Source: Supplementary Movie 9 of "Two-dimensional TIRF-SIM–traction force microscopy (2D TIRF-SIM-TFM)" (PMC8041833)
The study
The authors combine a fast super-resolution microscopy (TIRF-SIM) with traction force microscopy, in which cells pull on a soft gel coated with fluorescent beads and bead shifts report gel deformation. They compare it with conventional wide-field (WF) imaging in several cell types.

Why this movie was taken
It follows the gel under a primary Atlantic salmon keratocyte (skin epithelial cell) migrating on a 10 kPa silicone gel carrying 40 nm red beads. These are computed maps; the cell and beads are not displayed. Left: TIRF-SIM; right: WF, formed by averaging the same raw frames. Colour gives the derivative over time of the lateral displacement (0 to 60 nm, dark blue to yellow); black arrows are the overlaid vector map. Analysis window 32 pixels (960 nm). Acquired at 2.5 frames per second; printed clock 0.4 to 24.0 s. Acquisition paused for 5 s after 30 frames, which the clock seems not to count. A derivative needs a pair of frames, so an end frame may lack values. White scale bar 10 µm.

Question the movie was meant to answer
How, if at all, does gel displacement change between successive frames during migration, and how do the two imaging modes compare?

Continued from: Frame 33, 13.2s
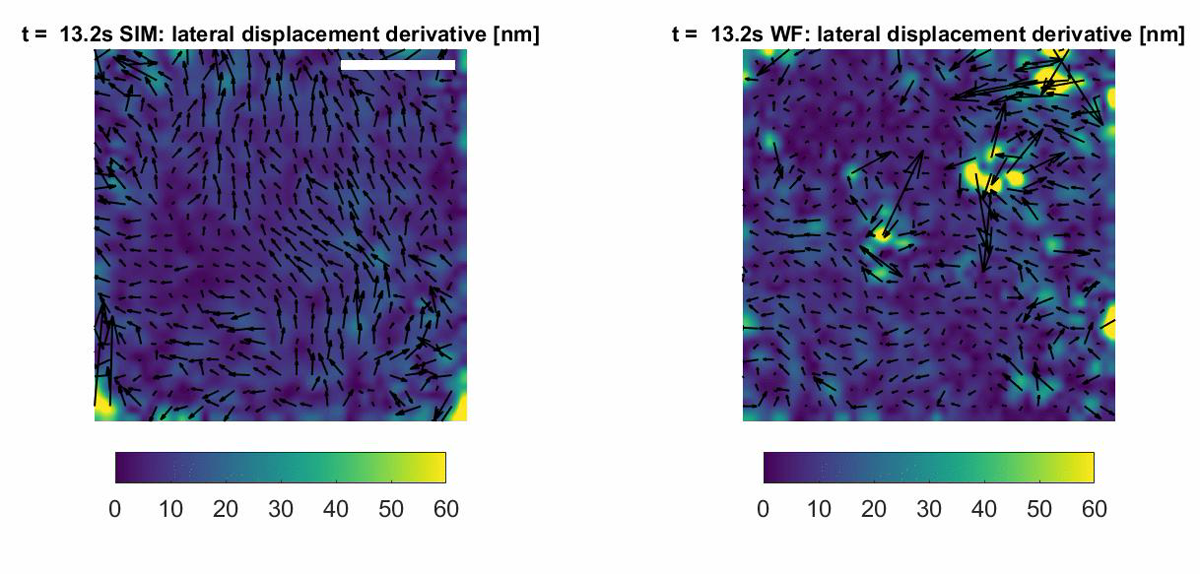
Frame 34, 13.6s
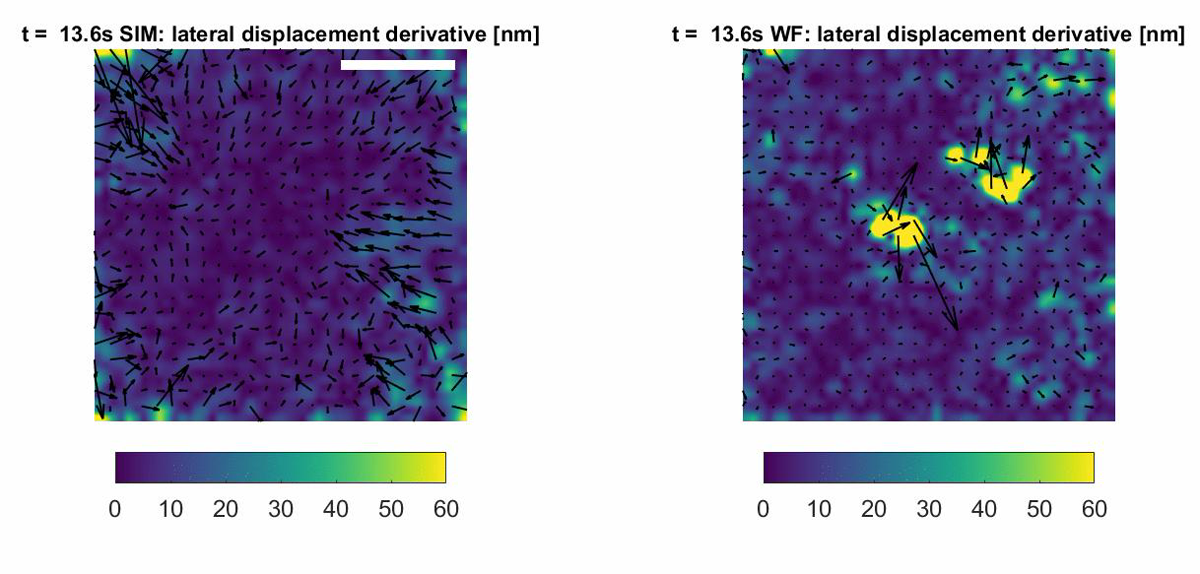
The keratocyte pulls the gel inward at both wings, and the quieter background makes the right side visible. The whole-field shift of 13.2 s has died away in SIM, leaving the central gel mostly below 10 nm, while a band at the right wing moves inward by up to roughly 20 nm. Uniform drift cannot move one flank past a nearly still centre, and myosin loading adhesions there could.

The opposing pull is present too, though less plain in the map. Companion bead motion gives about 6 nm inward at each wing, the same in SIM and WF images, so the step is balanced as contraction requires. It is also no larger than earlier steps, so it fits steady forward travel of the tractions rather than a new contraction. Gel behind the right wing moves by only about 1 nm, so release there is still waiting.

WF's central spot enlarges with diverging vectors and the patch ahead of the cell rearranges, neither with a SIM counterpart. A brighter WF map here therefore probably reports more false bead matches, not stronger pulling.

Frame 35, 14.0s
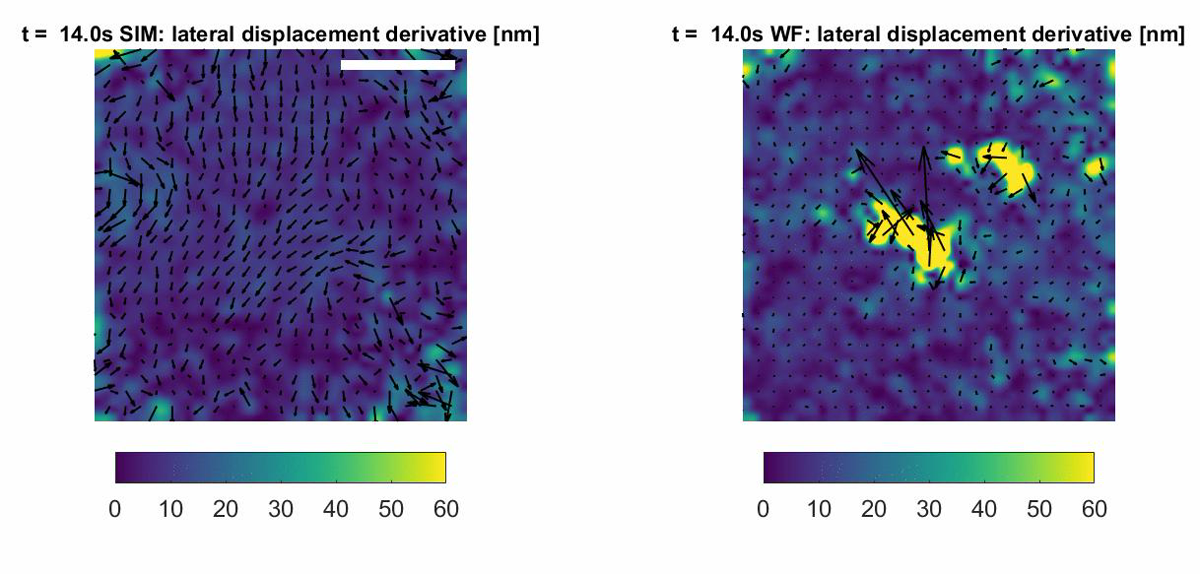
The keratocyte sustains its pull from both sides while the gel as a whole drifts across it. In SIM, the right-wing band of 13.6 s fades, and the gel ahead of and beneath the cell moves together, downward and then down-left, by about 10–15 nm. Companion bead motion contains a shared shift of about 6 nm in that direction, probably vibration or drift.

With that removed, the gel still moves inward by about 5 nm at the left wing and 6 nm at the right, in the same frame. The flanks only appear to take turns because the shared shift favours one and then the other. Pull on both sides at once is what myosin tension between paired flank adhesions should give. Outward motion behind the right wing is about 2 nm, a little more than in the frames since the pause.

WF's central spot spreads, and its strongest vectors flip from mainly downward to upward; the patch ahead of the cell also changes heading. Neither appears in SIM, again favouring unstable bead matching over adhesion release.

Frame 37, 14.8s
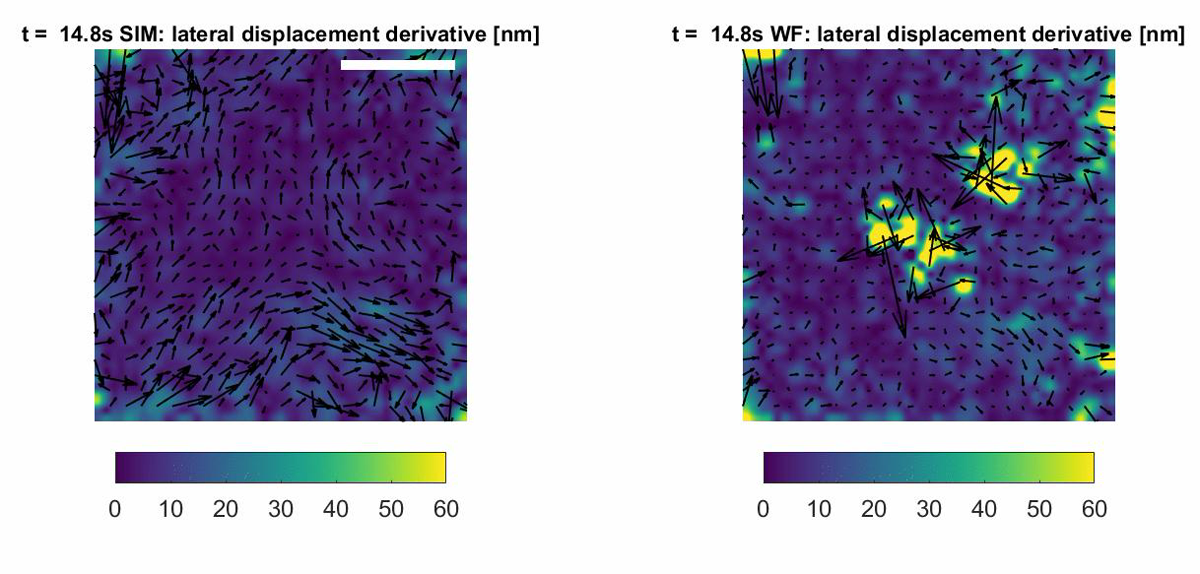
The keratocyte starts to release the gel behind its right wing again while both wings keep loading ahead. At 14.4 s SIM shows a broad aligned shift over the rear half of the field; by 14.8 s this has become a band moving rightward and slightly down, outward from the cell, at roughly 20–30 nm while the central gel stays mostly below 10 nm. WF shows weaker but similarly directed vectors there.

Companion bead motion, with the gel-wide shift removed, confirms it: outward steps of about 5 and then 9 nm behind the right wing, after almost none since the pause, with inward steps of about 6 nm per frame just ahead and 3–5 nm at the left wing. The cell's rear has therefore probably begun to slip or lose tension at old adhesions. The arched sheet that extends under the rest of the rear margin is weaker and could still include vibration.

WF's central spot breaks up with crossing vectors and the patch ahead of the cell scatters. Neither has a SIM counterpart, again favouring mistracking.

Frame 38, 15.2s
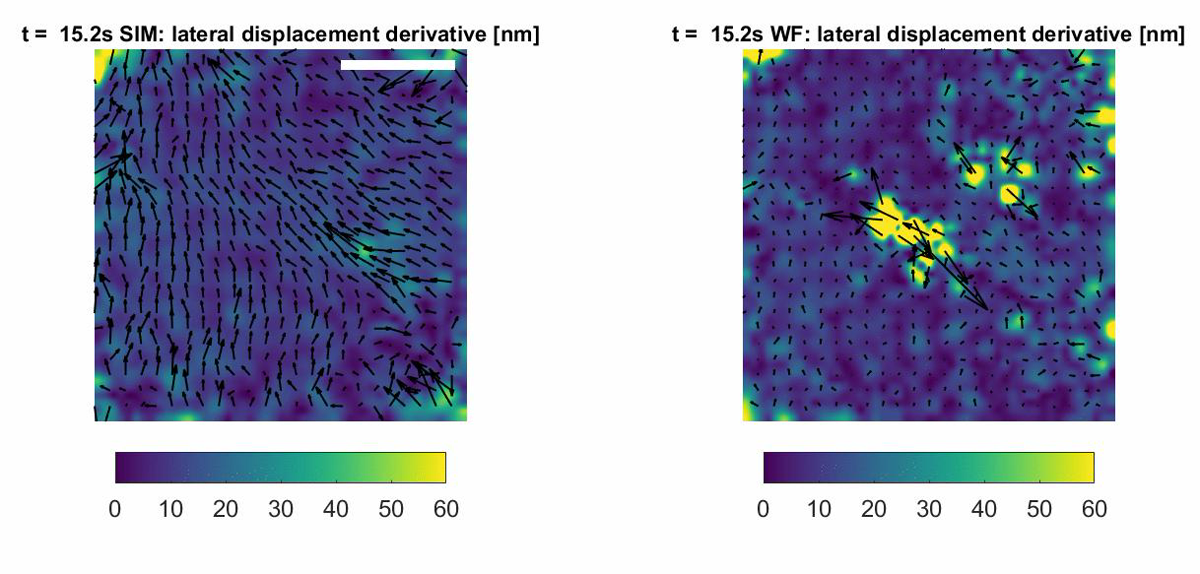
The keratocyte continues to let the gel recoil behind its right wing, but an upward shift of the whole field hides this. Most of the gel moves together by about 10–20 nm, upward near the left wing and up-left near the right. Companion bead motion contains a shared upward shift of about 6 nm, which drift or vibration best explains.

With that removed, the gel behind the right wing is still moving outward by about 4–6 nm, and the gel just ahead of it inward by about 5 nm, with about 4 nm of opposing inward motion at the left wing. The outward band of 14.8 s therefore only seems to lose its order. Near the right wing the inward pull and the shared shift point the same way, so SIM reaches roughly 30–40 nm at one small spot. Loading ahead and release behind together are what the moving cell should produce.

WF's central spot regathers into a streak whose ends point in opposite directions, while the patch ahead of the cell splits into small spots. SIM's gel moves smoothly through both areas, again favouring mistracking.

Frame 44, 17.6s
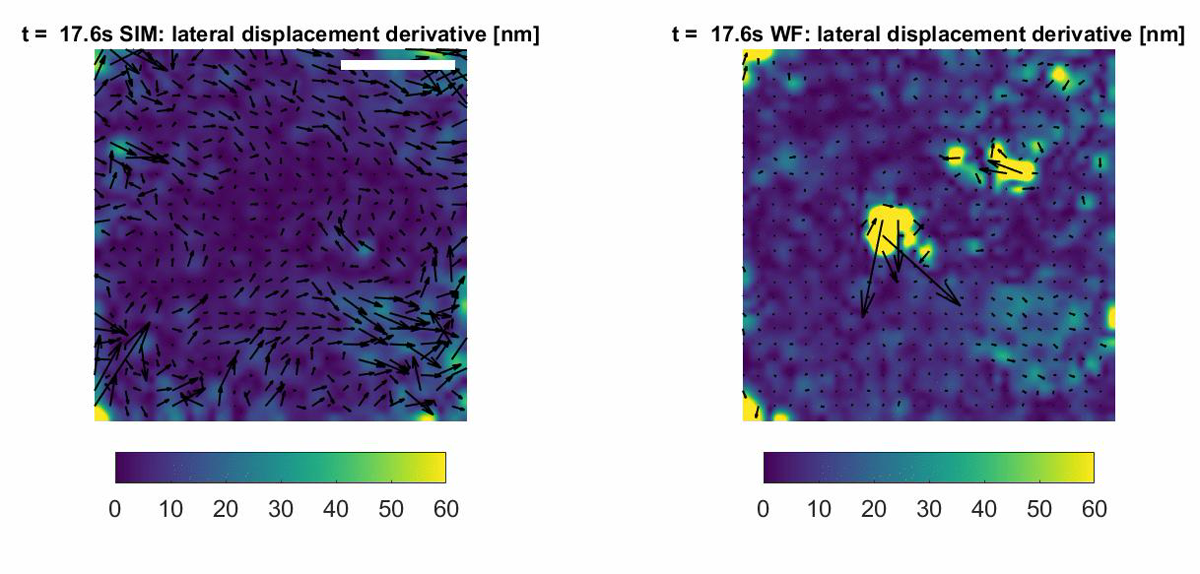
The keratocyte sheds strain behind its right wing in two pulses while it keeps loading both wings. Companion bead motion, with the gel-wide shift removed, moves outward there by about 8–10 nm per frame at 15.6 and 16.0 s, slows to about 2–4 nm from 16.4 to 17.2 s, then rises to about 10 nm at 17.6 s. None of these steps reverses, so net release adds up to nearly 40 nm. Inward motion adds up to about 30–35 nm at each wing over the same time, so flank loading stays smooth while the rear lets go unevenly, as adhesions that fail in groups would do.

The maps show parts of this. SIM has outward vectors behind the right wing at 15.6 and 16.0 s, and at 17.6 s it reads roughly 15–30 nm there while WF shows a similarly raised, aligned patch. The strong inward right flank at 16.8 s, about 20–25 nm, includes a leftward shift of the whole gel, probably drift or vibration.

WF's two strong patches change direction without matching SIM hotspots, again favouring mistracking.

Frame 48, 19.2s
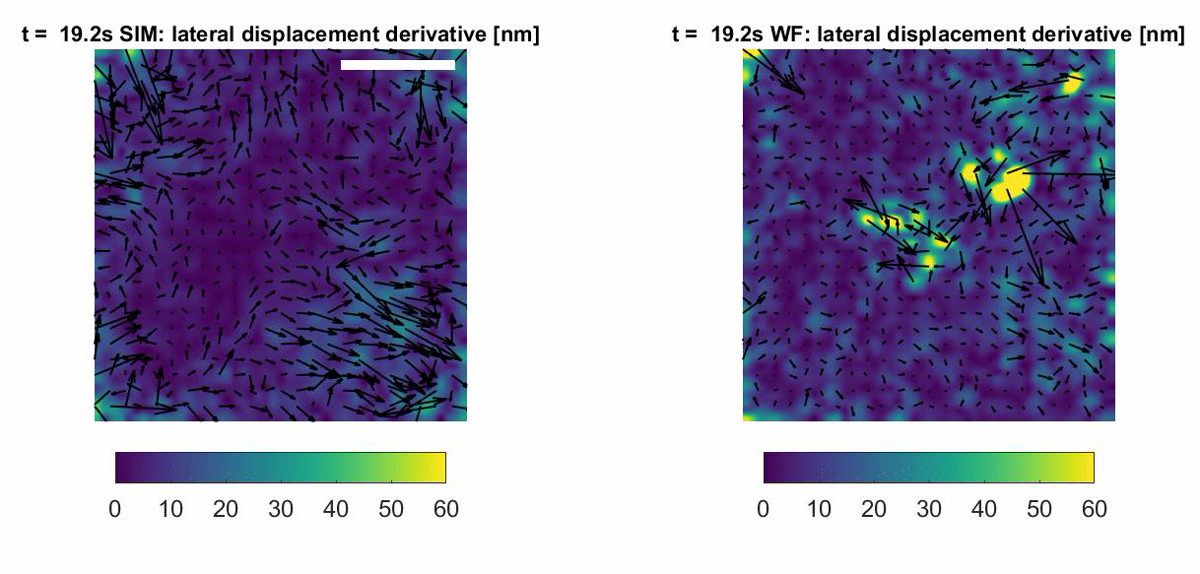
The keratocyte undergoes its strongest sustained release since the pause: the gel behind its right wing moves outward in all four frame steps. Companion bead motion, with the gel-wide shift removed, gives about 8–14 nm per frame there, some 45 nm in total, in both SIM and WF images. Trailing adhesions slipping or losing tension would explain this.

The SIM map shows the same layout in pieces. At 18.0 and 18.4 s a band at the right wing moves inward by about 15–25 nm, and just behind it the gel moves outward and down by roughly 20–35 nm at 18.8 s and keeps going at 19.2 s, while the centre stays mostly below 10 nm. A shared leftward shift at 18.4 s and rightward shift at 18.8 s favour first one lobe and then the other, so the two seem to alternate when they act together. The left wing also keeps loading inward by about 4–5 nm per frame, which balances the right.

WF's strong spots flip or splay without SIM counterparts, and the central one fragments, again favouring mistracking.

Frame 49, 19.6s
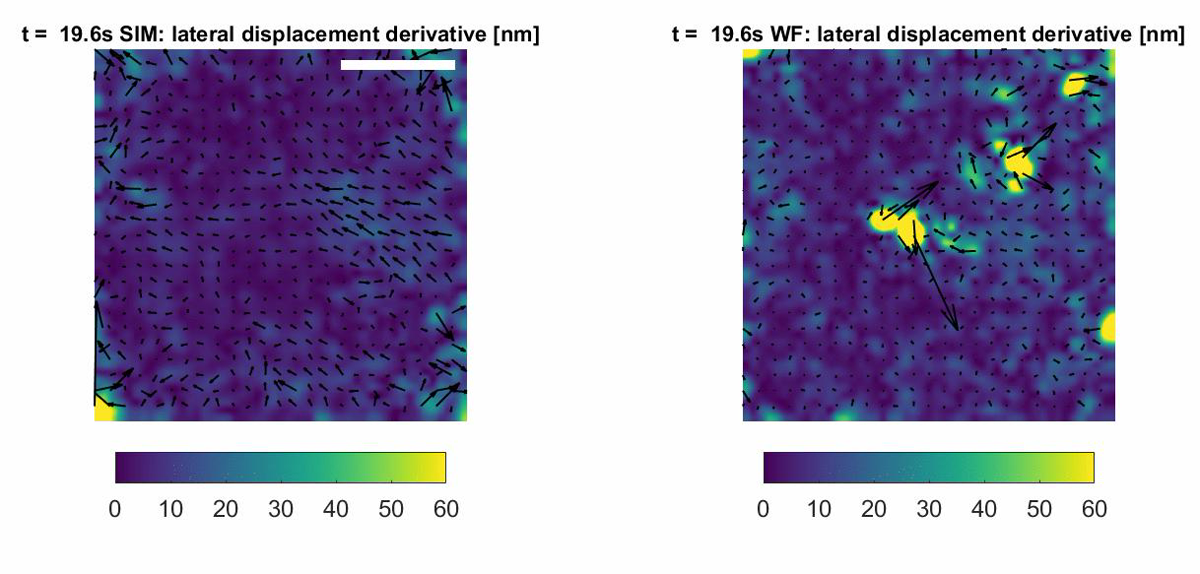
The keratocyte slows its release behind the right wing but does not stop, and it keeps drawing in the gel just ahead. In SIM, the outward motion that dominated at 18.8 and 19.2 s has faded. A band at the right wing moves inward, left and slightly up, by about 15–20 nm, and WF has weak vectors in a similar direction.

Companion bead motion, with a shared shift of about 2 nm removed, gives roughly 8 nm inward at the right wing and still about 4–5 nm outward behind it, so the earlier slip is kept rather than undone. The left wing moves inward by about 6 nm in the same step and shows as a small patch in SIM. This is the opposing pull that myosin tension across the cell should supply, and it favours cell mechanics over back-and-forth vibration.

WF's central fragments regather with diverging vectors where SIM has no hotspot, again favouring mistracking.

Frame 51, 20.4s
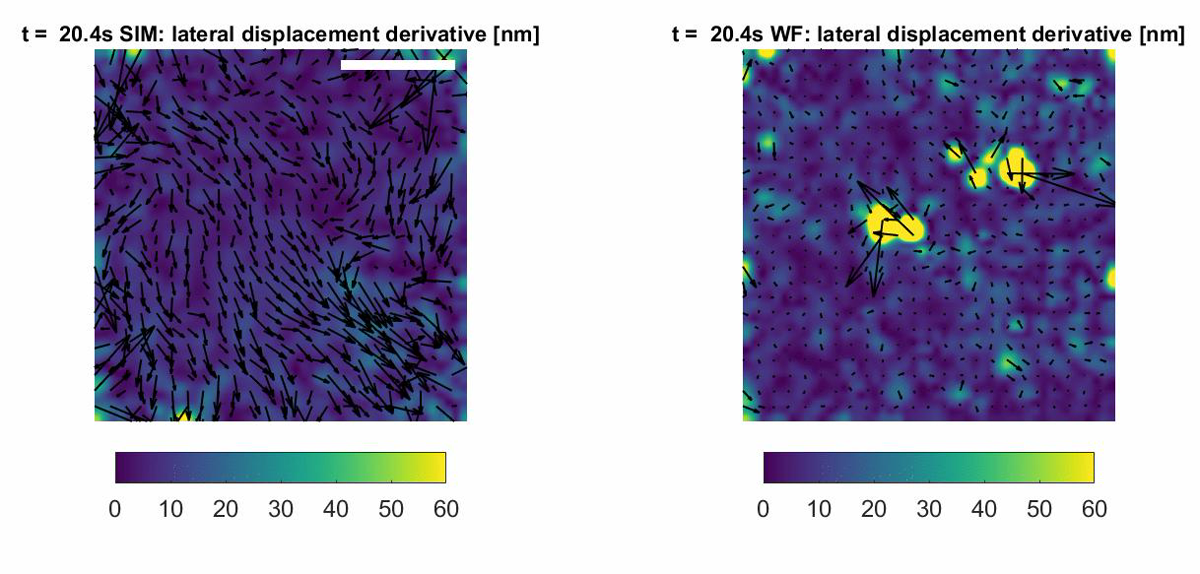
The keratocyte loads its right wing and lets the gel relax just behind it, in the clearest pairing since 19.2 s. At 20.0 s the inward band at the right wing narrows and strengthens to about 30 nm at one spot in SIM, while the gel directly behind moves outward and down and the centre stays mostly below 10 nm. By 20.4 s the outward motion reaches roughly 20–30 nm, with a small inward remnant ahead.

Most of the gel also shifts downward by about 4 nm at 20.4 s, so vibration or drift enlarges the outward lobe in the map. With that removed, companion bead motion gives about 7–10 nm per frame inward at the right wing and 4–9 nm outward behind it, with 4–5 nm inward at the left wing. WF bead images agree, though the printed WF map is patchy. Adhesions pulling ahead and slipping behind explain the layout, which has now moved forward with the wing.

WF's two strong patches change heading without matching SIM hotspots, again favouring mistracking.

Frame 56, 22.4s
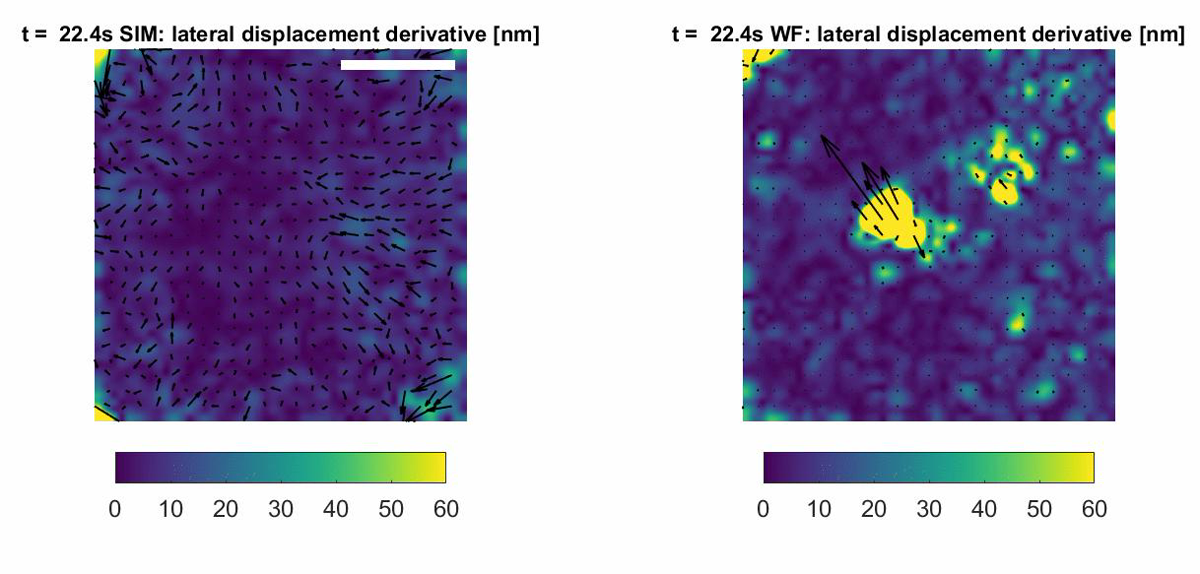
The keratocyte keeps loading both wings and unloading the gel behind them, and the left wing now shows the paired layout as plainly as the right. At 22.0 s SIM has a right-wing band moving inward with outward, downward motion behind it, and the inward part stays at 22.4 s at roughly 15–25 nm. The leftward vectors at the left margin at 22.0 s lie just behind that wing's inward zone, so they probably mark recoil of the gel the wing has passed rather than a missing pull.

Companion bead motion, with shared shifts of up to about 6 nm removed, is inward in every frame, about 4–7 nm at each wing. It is outward by up to about 9 nm behind the left wing and 2–7 nm behind the right. The right-wing lobes seem to vanish at 20.8 and 21.2 s mainly because the whole gel moves rightward then. WF bead images carry the same motion, so reconstruction error is unlikely to be the cause.

WF's central patch swings from downward to upward, and the patch ahead of the cell fragments, without SIM counterparts, again favouring mistracking.

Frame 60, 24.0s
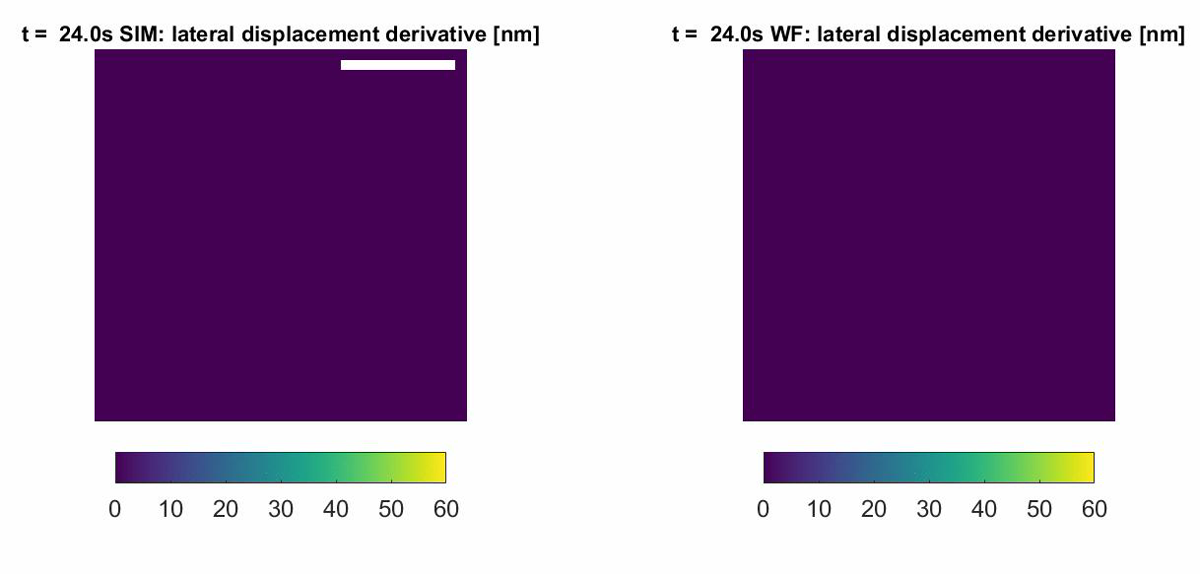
The cell's mechanics cannot be read at 24.0 s: both maps drop to uniform zero without vectors because the last image repeats the one before, as the companion recording shows, not because the keratocyte stopped or let go.

Just before that, the cell is still advancing its tractions. In SIM, much of the gel shifts upward together at 22.8 s, probably drift or vibration. By 23.2 s the right wing shows inward motion of about 15–25 nm with outward, downward vectors behind it, and at 23.6 s the layout is weaker. With the shared shift removed, companion bead motion is inward by about 3–5 nm per frame at the left wing and 5–7 nm at the right through 23.6 s, and outward by about 4–8 nm behind both.

WF's central patch changes heading without a SIM hotspot, as mistracking predicts. Across the movie, both wings load inward and unload behind in almost every frame, at a pace that the step across the pause simply sums. The peak deformation changes little at the left wing while it moves forward, so this is mostly a standing pull carried by gliding.

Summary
A keratocyte moves by pushing actin forward in its lamellipodium while myosin II pulls on adhesions, which strain the elastic gel. These maps show only changes in strain since the previous frame. The cell is hidden, but companion recordings of the same cell show it gliding forward at about 0.12 µm/s. With gel-wide shifts removed, their bead motion runs inward at both wings in every step, about 3–10 nm per 0.4 s, and mostly outward just behind them. Shared shifts of similar size, probably vibration or drift, cover this in single maps and make one wing or the other seem active. The rear right corner releases unevenly, strongly at 2.0–3.2 s, hardly at 12.4–13.6 s, and again at 14.8–16.0 and 17.6–19.2 s. At 12.0 s one step spans the uncounted 5 s pause and sums about 100 nm of the same motion at each wing; it is not a burst. Peak deformation stays near 750–790 nm at the left wing while moving forward, so the pull is mostly carried along by gliding. At 24.0 s the maps are blank because the last image repeats the one before.

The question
Gel displacement does change between successive frames: the flanks load and the rear unloads by several nanometres per 0.4 s. This is close to the jitter, so a single map rarely proves it, but the direction is consistent and cell-free gel shows only small fluctuations around zero. Over 1.6 s intervals (Supplementary Movie 10) the wing lobes become visible at most steps in SIM and at several in WF. SIM gives smoother vector fields here. WF repeatedly shows spots above 60 nm with conflicting vectors, one on free gel just ahead of the leading edge and one beneath the cell body; these are probably mistracking. SIM and WF agree plainly at 12.0 s and on the rear right corner at 3.2 and 17.6 s. Because the WF bead images carry the same motion when followed over broader areas, the main SIM patterns are not reconstruction error. Both modes share the same raw frames, so agreement does not exclude vibration.

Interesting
First, release at the rear right corner comes in pulses of about 8–20 nm per frame while flank loading stays smooth. At 2.0–3.2 s it coincides with the wing tip pulling in by about 1.2 µm. I am fairly confident of the release, less so that groups of adhesions fail together. Imaging labelled vinculin or paxillin with the beads would test whether they slide or disassemble in step.

Second, the wings differ: peak deformation is nearly constant on the left, but on the right it rises from about 450 to 570 nm by 12–16 s and falls to about 465 nm by 23 s. The right flank may tighten and then relax as its rear slips. Confidence is moderate. Labelled myosin, or a partial dose of blebbistatin, would show whether contraction or adhesion sets this.

Third, peak motion across the pause, about 7–9 nm per 0.4 s, matches the rate before it, so gliding probably continued unchanged. Confidence is fairly high, but a brief slip inside the pause cannot be excluded; recording without a pause would settle this.

